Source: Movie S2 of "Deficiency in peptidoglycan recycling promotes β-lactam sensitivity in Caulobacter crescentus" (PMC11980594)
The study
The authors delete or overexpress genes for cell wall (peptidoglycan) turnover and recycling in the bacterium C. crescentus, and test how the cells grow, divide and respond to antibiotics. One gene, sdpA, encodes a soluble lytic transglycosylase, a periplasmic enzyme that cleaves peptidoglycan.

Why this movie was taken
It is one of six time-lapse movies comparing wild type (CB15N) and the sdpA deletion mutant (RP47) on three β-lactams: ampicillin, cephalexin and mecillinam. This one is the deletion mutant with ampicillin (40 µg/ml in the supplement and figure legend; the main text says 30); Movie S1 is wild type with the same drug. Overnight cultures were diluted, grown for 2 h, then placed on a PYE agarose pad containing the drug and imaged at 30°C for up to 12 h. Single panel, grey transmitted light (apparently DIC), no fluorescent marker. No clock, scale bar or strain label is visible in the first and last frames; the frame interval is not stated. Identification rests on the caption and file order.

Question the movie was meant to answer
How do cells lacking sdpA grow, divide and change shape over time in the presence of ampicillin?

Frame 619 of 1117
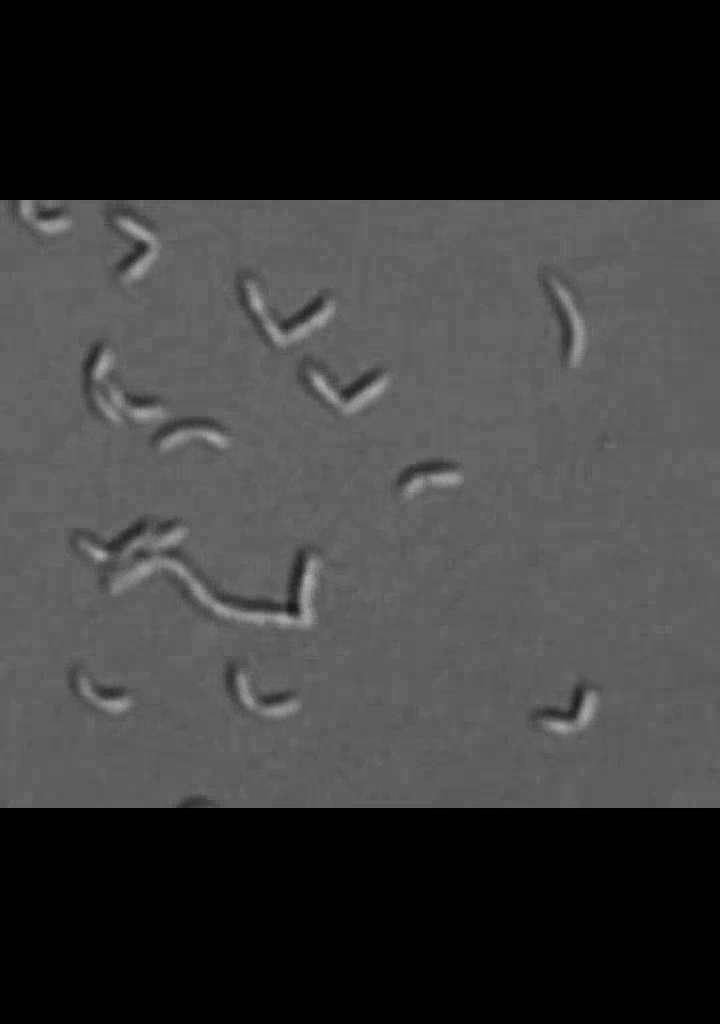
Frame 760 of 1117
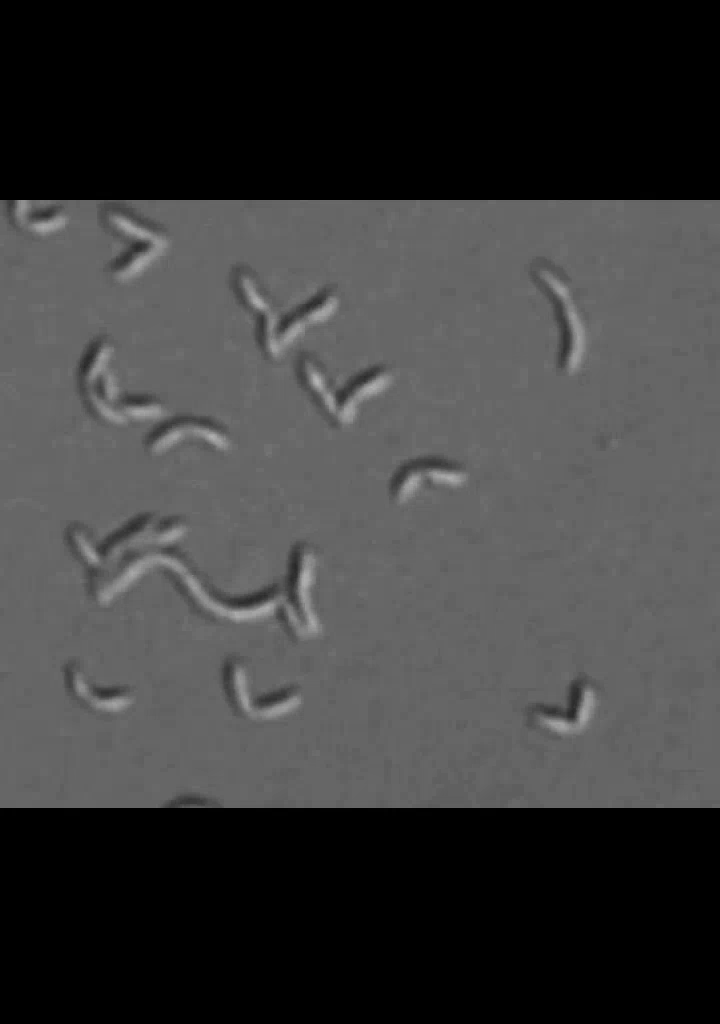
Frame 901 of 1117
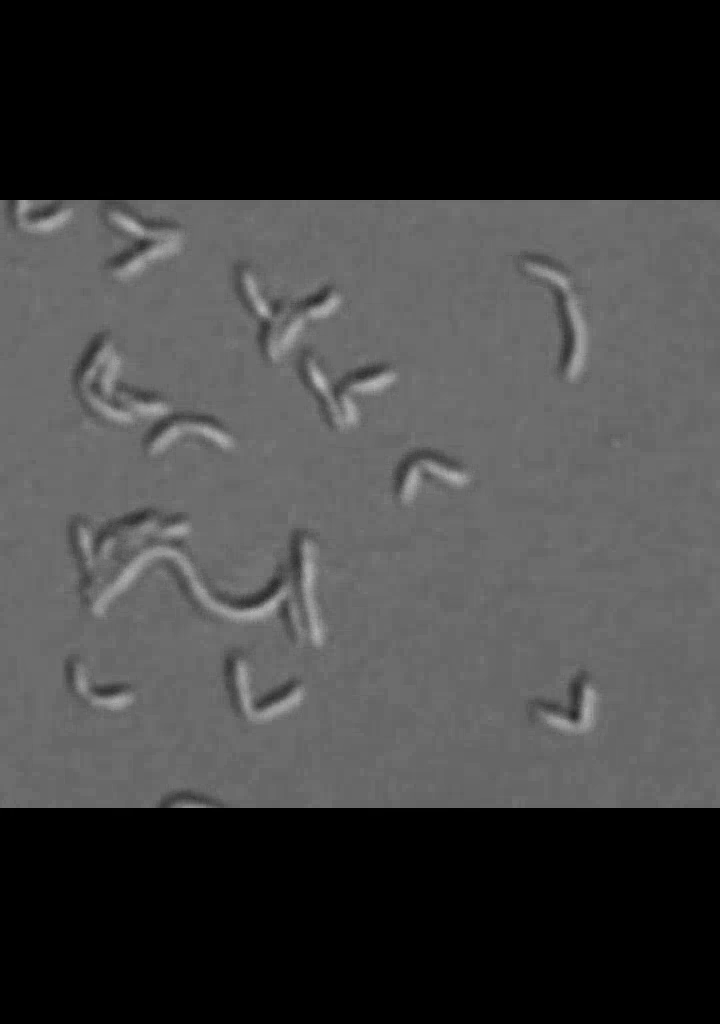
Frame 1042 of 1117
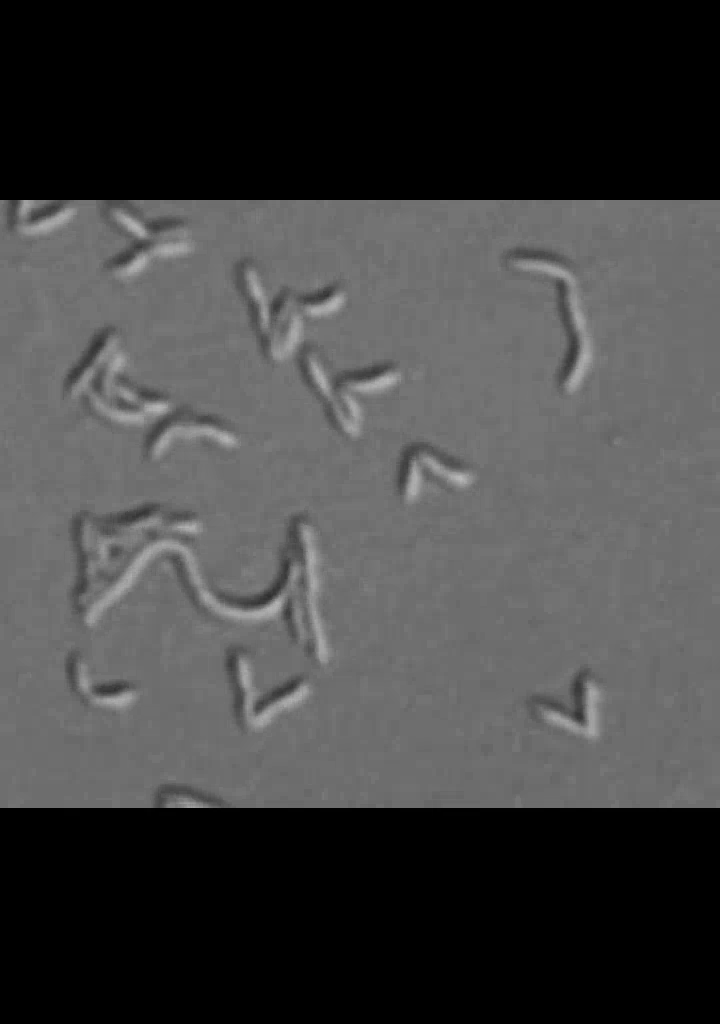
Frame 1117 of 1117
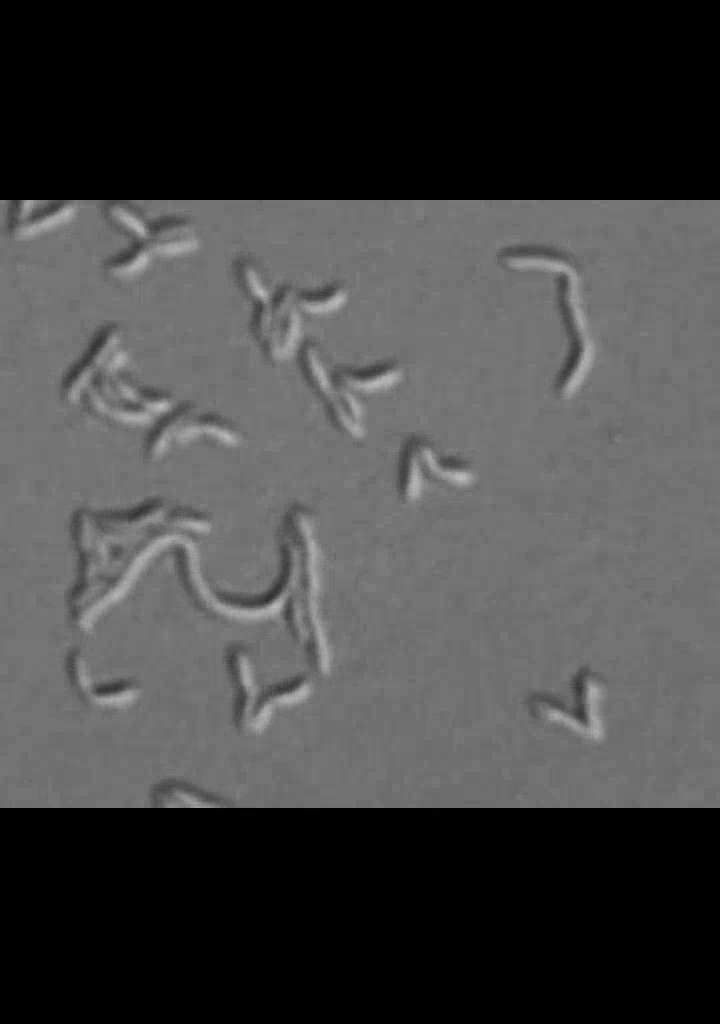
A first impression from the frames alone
Y stems lengthen with their tips together, as if sister poles are tethered at the very end. The V becomes a Y by adding two parallel segments beyond the point where the arms diverge. In the largest chevron, from about frame 925 to 1117, the stem looks like a narrow loop: a gap opens between the two bodies while the ends still meet. Poles that were free and merely crowded should slide apart, as the filament's first daughter did. A loop closed at its tip would suggest that a last envelope link sits at the poles while wall is inserted just behind them. Known: inert poles and wall growth near the new pole or division site occur in this species. Inference: wall synthesis at the septum outruns cutting of the final link. Y shapes also occur in the wild-type movie, so SdpA is not the sole cause.

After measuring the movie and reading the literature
Growing Y shapes fit a second division hinge
All six stems seen in the mutant movie form where a folded cell pair bends again partway along an arm, as in a second division; whether the inner tips are physically tied together cannot be told, because some pairs stay level and others clearly slide apart.

The tests that would settle this (membrane dye, photobleaching, wall pulse-chase, cryotomography) cannot be run on a grey DIC movie. What can be asked is where the stems form, and whether their tips stay level.

A curved cell folds into a V and then gains a stem. In all six stems found in the mutant movie, at least one arm is hinged partway along; the two fully visible folded cells without a hinge have no stem by the last frame. In the largest chevron one hinge is already visible at frame 671, before the Y is plain. Wild type on ampicillin shows mid-arm narrowing followed by four bodies. This fits a second division, with two inner cells forming the stem. That the hinges are finished divisions is inferred.

Do the tips stay together? Among four measured mutant stems, two stay level (largest chevron and top-left), one slides apart by 38 px (filament corner), and one is ambiguous between a hooked end and two tips (neighbour). An earlier reading that the top-left tips slide was a threshold error and is withdrawn. In the one wild-type stem measured, the tips move about 24 px relative to each other between frames 845 and 1091. So tips can stay level for hundreds of frames, which supports part of the first reader's observation, but the named filament corner contradicts it as a rule. In the largest chevron the slit itself is uncertain, because the stem lies near the DIC shear axis.

Growth behind a tethered pole is not shown. The stem share of each arm is nearly constant and three of four outer segments lengthen, one does not. HADA label in the paper is patchy along ampicillin-treated mutant cells, but in a different culture and not in Y shapes.

A permanent tether cannot explain the sliding stems. In the level ones, a link, late release, and simple adhesion between equally growing sisters all remain possible.

The source paper says the mutant was division-compromised and filamentous; its Fig. 4 shows folding without comment. Supplementary Fig. 3 could be read only as a legend. The nearest known work describes side-by-side sliding and four-cell arrays in E. coli on agar and debates elastic links against substrate effects; polar adhesion and buckling are also known. What remains new is a small case: level-tipped Y shapes in curved Caulobacter on ampicillin, also in wild type, cause untested.

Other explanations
1. Lasting link at the extreme poles: about 20% in A or top-left, under 5% for all stems. For: level tips in 2 of 4. Against: C slides 38 px and the wild-type stem about 24 px. Not excluded where tips are level.
2. Temporary link, released late: about 35%. For: C joined until about 861 then separating, wild type level then sliding. Against: nothing here separates it from adhesion of equally growing sisters.
3. Surface adhesion and equal growth without a link: about 45%. For: known in E. coli. Not tested here. Rivals 1-3 are explanations of the level tips and compete with each other, not with the second division.
4. Branching of one cell: about 5%. Against: bodies slide in C and wild type. Cytoplasmic continuity is untested.
5. DIC shading making the loop outline in A: about 30%. The shear axis is unfavourable and A gave no two clean ridges.
Wall inserted just behind the pole is untested. Stem share stays near constant, which gives no support for purely tip-side growth, but outer-tip versus hinge growth within a segment cannot be resolved.

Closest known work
Nearest: PMC2818839 (opened at passages). E. coli daughters slide side by side on agar, then form 4-cell arrays after the second division; elastic link versus substrate interaction is debated. Same: two divisions, inner cells side by side, same open question. Differs: no drug, E. coli, no long-lived Y. Left as new: only the level-tipped Y in curved Caulobacter on ampicillin, in a few cells.
PMC3498271 (opened): same 4-cell array in E. coli O157:H7.
PMC5856753 (opened): old-pole adhesion makes sisters buckle and reposition.
PMC5607218 (opened): Caulobacter ftsE mutants joined by thin envelope connections; shows links can persist, but end to end.
PMC10336132 (opened): DipM controls SdpA and other autolysins; AmiC depletion chains cells.

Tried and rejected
Top-left offset of 7 px from a fixed threshold: withdrawn after a half-height measurement found none. 'Offset in 3 of 4 stems': withdrawn; it is 1 clear, 1 ambiguous, 2 level. Fourier integration of DIC: streaked. Unsigned tip measure: mixed neighbouring edges in C. Bright edge of the left wild-type body: too faint, so its dark edge was compared with the right body's bright edge; only the change over time is used. C served as positive control for tip sliding. Rates in minutes not given: frame interval unstated.

